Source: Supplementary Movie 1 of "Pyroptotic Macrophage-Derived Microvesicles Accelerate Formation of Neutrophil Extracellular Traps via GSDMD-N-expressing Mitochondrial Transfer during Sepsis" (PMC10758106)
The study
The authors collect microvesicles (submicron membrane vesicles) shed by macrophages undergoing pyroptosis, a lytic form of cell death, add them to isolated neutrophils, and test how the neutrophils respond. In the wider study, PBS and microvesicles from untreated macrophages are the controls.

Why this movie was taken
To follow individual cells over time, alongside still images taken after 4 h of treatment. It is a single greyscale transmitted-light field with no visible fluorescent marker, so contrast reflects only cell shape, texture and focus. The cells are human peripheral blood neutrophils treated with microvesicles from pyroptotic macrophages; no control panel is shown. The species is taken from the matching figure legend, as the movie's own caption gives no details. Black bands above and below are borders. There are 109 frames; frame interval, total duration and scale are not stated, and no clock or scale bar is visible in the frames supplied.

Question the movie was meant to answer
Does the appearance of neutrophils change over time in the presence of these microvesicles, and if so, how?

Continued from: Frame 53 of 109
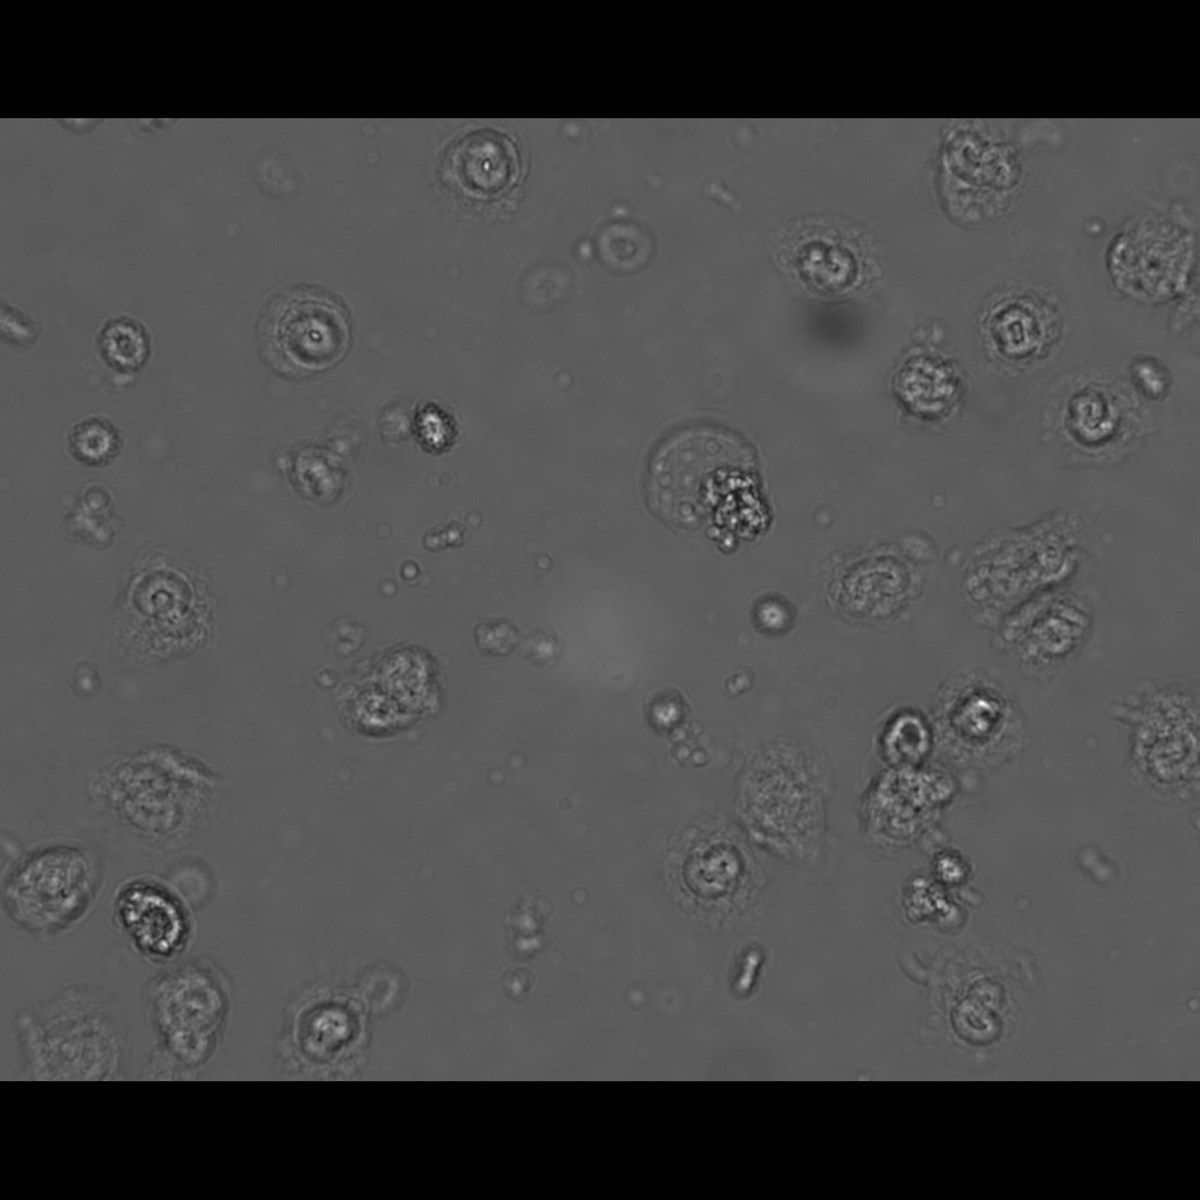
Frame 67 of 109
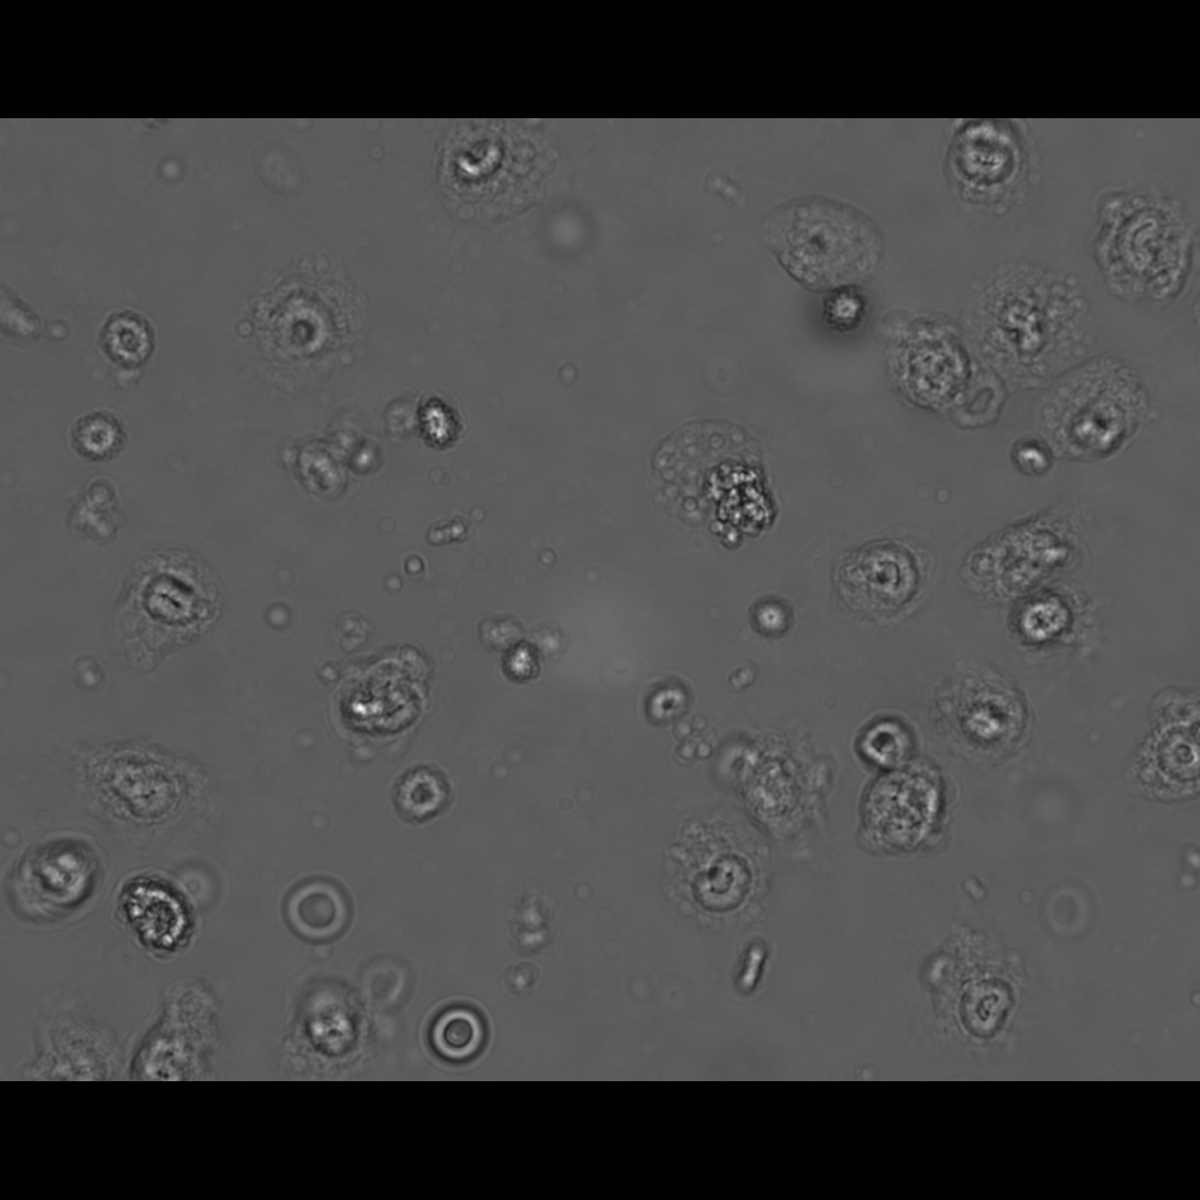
A first neutrophil now appears to lose membrane integrity. The dome in the cluster, which had already lost its nuclear lobes, keeps its smooth rim through frame 57; by frame 59 the rim's contrast has halved, leaving a ghost with nearly the same outline and a weak, scalloped edge. This fits rupture or leakage of cytoplasm, since less protein inside means less optical contrast. The vesicle-like rings in the ghost were already present before the rim failed, so rupture exposes them rather than making them. The pathway is not identified.

The upper-right cell with two bright nuclear lobes first spreads into a smooth, pointed body. Its lobes are bright at frame 64 and replaced at frame 65 by an even, finely granular interior, while the outline hardly changes. That speed favours nuclear breakdown over flattening. It fits chromatin decondensation, though no chromatin is seen outside.

The two circular upper-left cells exchange their smooth rims for broad skirts studded with vesicle-like rings, with the nucleus drawn into a bright crescent. In NET formation described elsewhere, membrane vesicle shedding is an early step, itself preceded by actin disassembly (PMC7502743), so these cells may be entering a similar programme. Other neutrophils still remodel: the far-right cell narrows into a wedge, rounds and narrows again, so death is not synchronous.

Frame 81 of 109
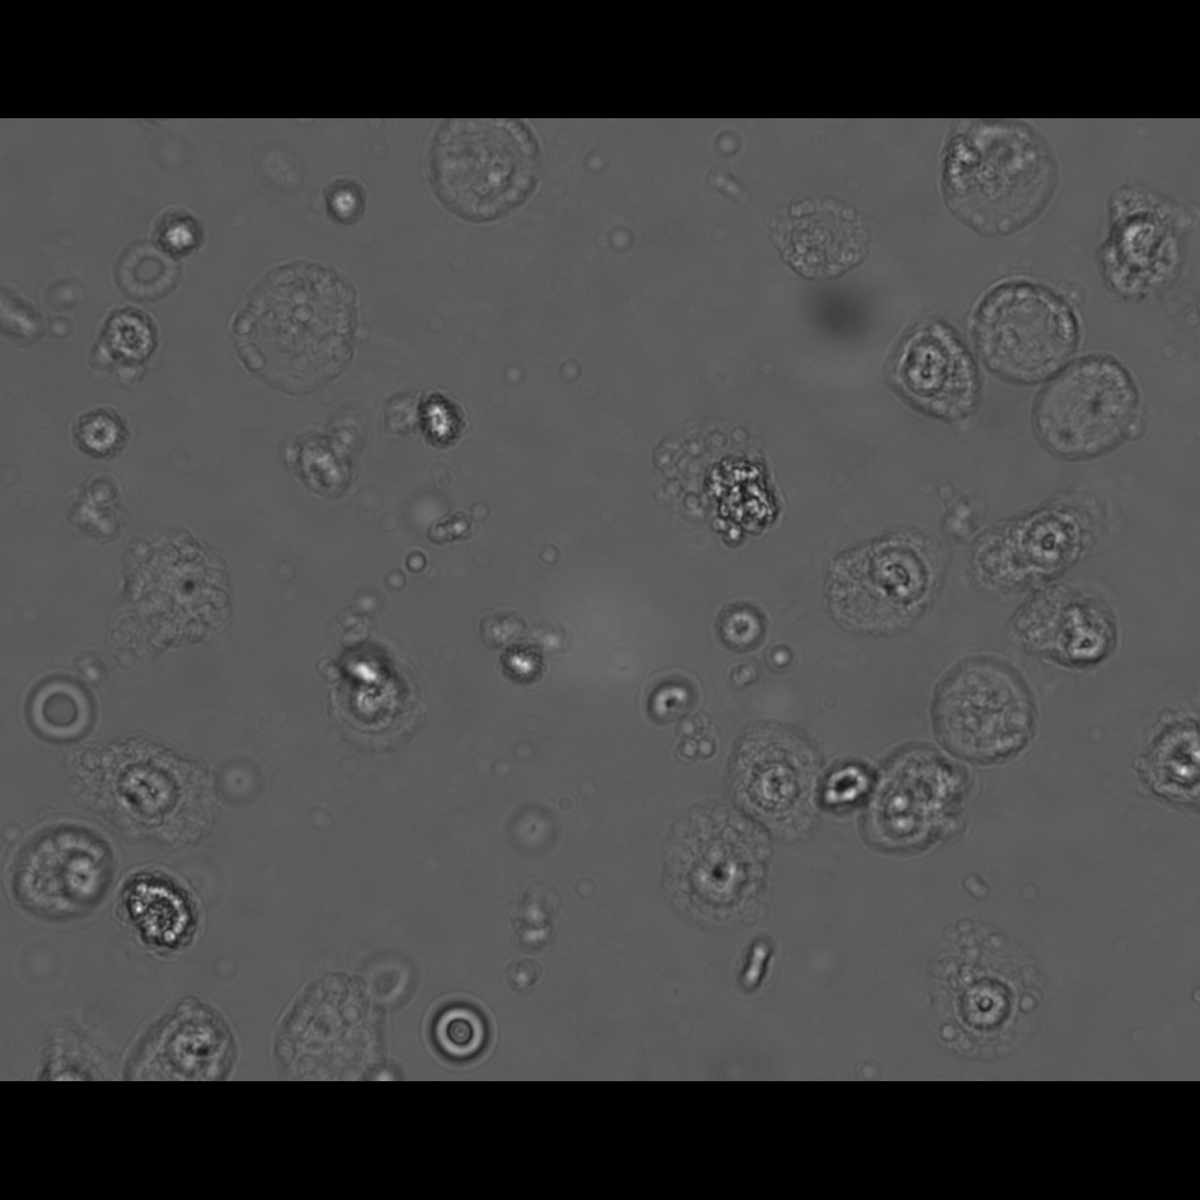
Several neutrophils now pass through a similar sequence: nuclear breakdown, then loss of cell shape control. In two cells of the upper-right group and one above the lower-right cluster, the bright nuclear lobes fade by about frames 69–71, while ragged, vesicle-studded skirts persist. Smooth, round rims replace the skirts about 7–10 frames later, enclosing an even interior with vesicle-like beads along the rim. Chromatin is probably expanding and pushing other contents outward as the weakened cell rounds, as reported for NET formation, where chromatin fills the cell before it rounds and ruptures (PMC6138659). Flattening alone is unlikely, because the lobes disappear while the outline barely changes.

The order is not fixed. The left-hand top-edge cell rounds within about two frames of losing its nucleus, whereas the right-hand top-edge cell has a smooth, round rim by about frame 75 but keeps bright nuclear bodies until about frame 79. An upper-left cell loses its crescent nucleus gradually and is nearly round by frame 81; a ragged left-hand cell loses its contour near frame 79 and has not yet rounded.

The pointed cell rounds by frame 72, and by frame 73 its smooth rim is gone; it then shrinks to a granular remnant. That suggests membrane rupture, although unlabelled released chromatin could be invisible.

Neighbours that keep nuclear contours still sharpen, spread or contract, so entry into death remains asynchronous.

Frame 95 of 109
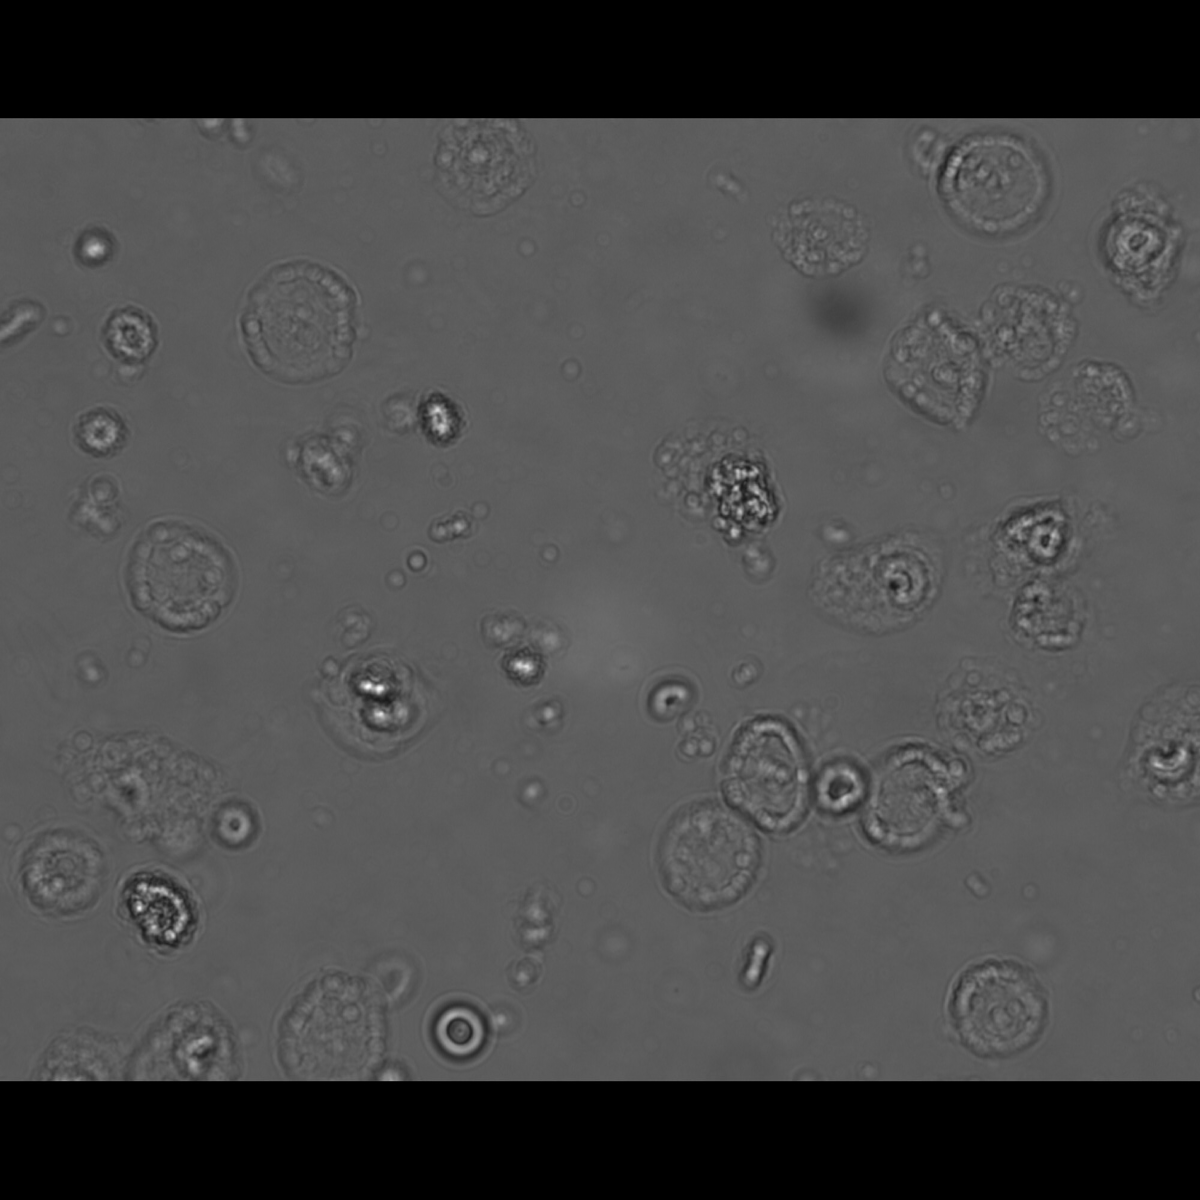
The neutrophils are now completing a stepwise death, and several end in what looks like membrane rupture. Of the smooth, swollen cells in the upper-right group, one loses its rim by frame 83 and the next by frame 85. The one above the lower-right cluster follows by frame 87, a compact centre-right cell by frame 92 and the left-hand top-edge cell by frame 93. In each the rim fails within one frame interval and leaves a paler or shrunken, granular remnant, so cytoplasm has probably leaked out. The vesicle-like rings in these remnants were already present before the rims failed.

Others are entering behind them. The compact centre-right cell shows the whole course: its nuclear lobes fade by frame 84, it rounds by frame 88 and has ruptured by frame 92. The lower-right flat cell loses its nuclear contour by frame 86 and rounds by frame 88; the ragged left-hand cell rounds by frame 87, the pair flanking the small ring-shaped cell develop thick, beaded rims by about frame 90, and the low cell touching one of them rounds by frame 93.

The swollen state is therefore variable, lasting about 4 frames in the compact cell and about 19 in the left-hand top-edge cell, whereas failure is abrupt. Chromatin decondensation and cortical failure followed by rupture would fit NET formation, though other lytic deaths remain possible and no extracellular chromatin is visible. A few neighbours keep nuclear contours, and one still contracts.

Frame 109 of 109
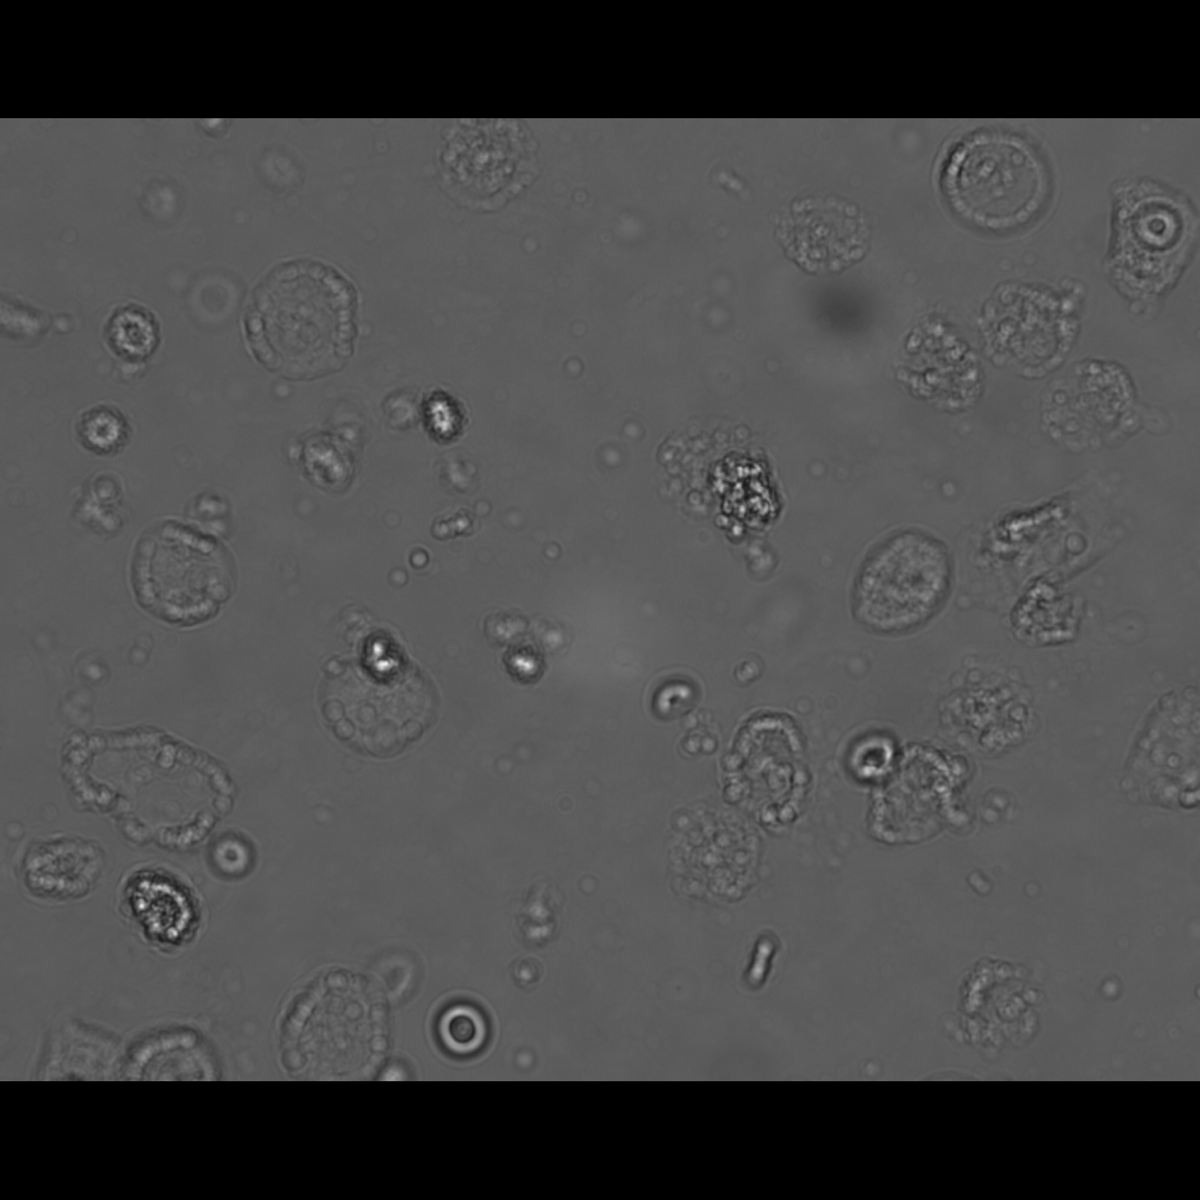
The neutrophils end the movie in widespread, still asynchronous lytic death. The rounded lower-right cell loses its smooth rim by frame 98 and the low cell beside the pair by frame 99; the thick rims of the pair flanking the small ring-shaped cell break up by about frame 104. The angular upper-right cell rounds by frame 98, loses its rim by frame 102 and is a shrunken remnant by frame 104.

Others are only entering. The centre-right cell's nuclear contour fades over frames 99–107, and at frame 108 the cell is abruptly a smoother oval, consistent with nuclear breakdown and then cortical failure. In the cell left of the cluster the remaining nuclear lobe disappears by frame 105 as it swells smoothly, but a compact refractile body persists at its margin, strengthening the idea of an attached or engulfed neighbour.

Rounding is not obligatory. The large ragged left-hand sheet clears centrally by frame 98 behind a beaded margin that then hardly changes, so its lysis is not shown. The contracted cell at the centre right loses its nuclear contour between frames 102 and 104 without rounding and leaves straight strands, which could be retraction fibres or chromatin.

Three swollen cells, two on the left and one at the top edge, still have intact rims after more than 20 frames, and the far-upper-right cell still spreads around a rounded, probable nucleus. NET formation fits, but without DNA labelling or a control, neither the pathway nor the vesicles' causal role is shown.

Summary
Neutrophils crawl by coupling actin-rich protrusion at the front to myosin-driven contraction of the rear. Stimulated neutrophils can also die lytically, sometimes releasing chromatin as NETs. At frame 1 the population is already mixed, with refractile round, polarised and thin, spread cells. Through about frame 30 many cells spread, round up and reverse, and a few crawl persistently, so most shape changes are reversible. From about frame 33 cells stop relocating and become centred discs with visible, probably nuclear contours, but they keep remodelling in place until about frame 72. The dome-shaped cell in the central cluster loses its nuclear lobes by about frame 34 and apparently ruptures at frames 58–59, the first to do so. From about frame 65 other neutrophils usually follow an order: nuclear contours fade, ragged, vesicle-studded skirts become smooth round rims, then the rims fail within one frame interval, leaving granular remnants. This probably reflects nuclear breakdown, failure of the actin cortex and membrane rupture. Timing varies: at frame 109 remnants, intact swollen cells and cells with nuclear contours coexist.

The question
Partly answered. Appearance clearly changes: motile, reversible shapes (frames 1–30) give way to centred discs with visible nuclear contours (frames 39–60), then smooth swollen cells and granular remnants (frames 65–109). The sequence resembles NET formation described in other work, in which the lobed nucleus is lost as chromatin expands, the cell rounds and the membrane ruptures (PMC6138659). No DNA label shows decondensation or released chromatin here, and the strands at the centre right could be retraction fibres. Other lytic deaths remain possible. With no PBS or untreated-macrophage vesicle control, the movie cannot separate a vesicle effect from adhesion, culture ageing or light damage. Without a timescale, rates cannot be given.

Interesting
1. Nuclear contours usually vanish within a few frames while the outline barely changes, and rounding follows about 1–10 frames later; one top-edge cell rounds first. Nuclear breakdown may therefore usually precede cortical failure, although actin could disassemble earlier unseen, as reported for NET formation (PMC7502743). Moderately sure. Test with live actin and DNA dyes plus an impermeant DNA dye, with and without PAD4, elastase or gasdermin D inhibition.

2. Contact with dying material may or may not hasten death. The earliest rupture is in the cell that spread around the granular mass (frame 19), but two neutrophils that covered small cells near frames 29–30 kept nuclear contours until about frames 102–104, later than most. Low confidence: three cells, no proven uptake. Test by relating uptake of labelled debris or red cells to time of membrane permeability across many cells.

3. Vesicle-like rings appear in skirts and swollen cells before rims fail, then line the rim as beads. Vesicle formation may therefore be an early step rather than a product of rupture. The left-hand sheet with a beaded margin never rounds, but its lysis is not shown. Moderately sure of the order, unsure whether the rings are shed membrane or internal organelles. Test with membrane, ER and annexin V labels, then transfer purified neutrophil vesicles to fresh neutrophils.

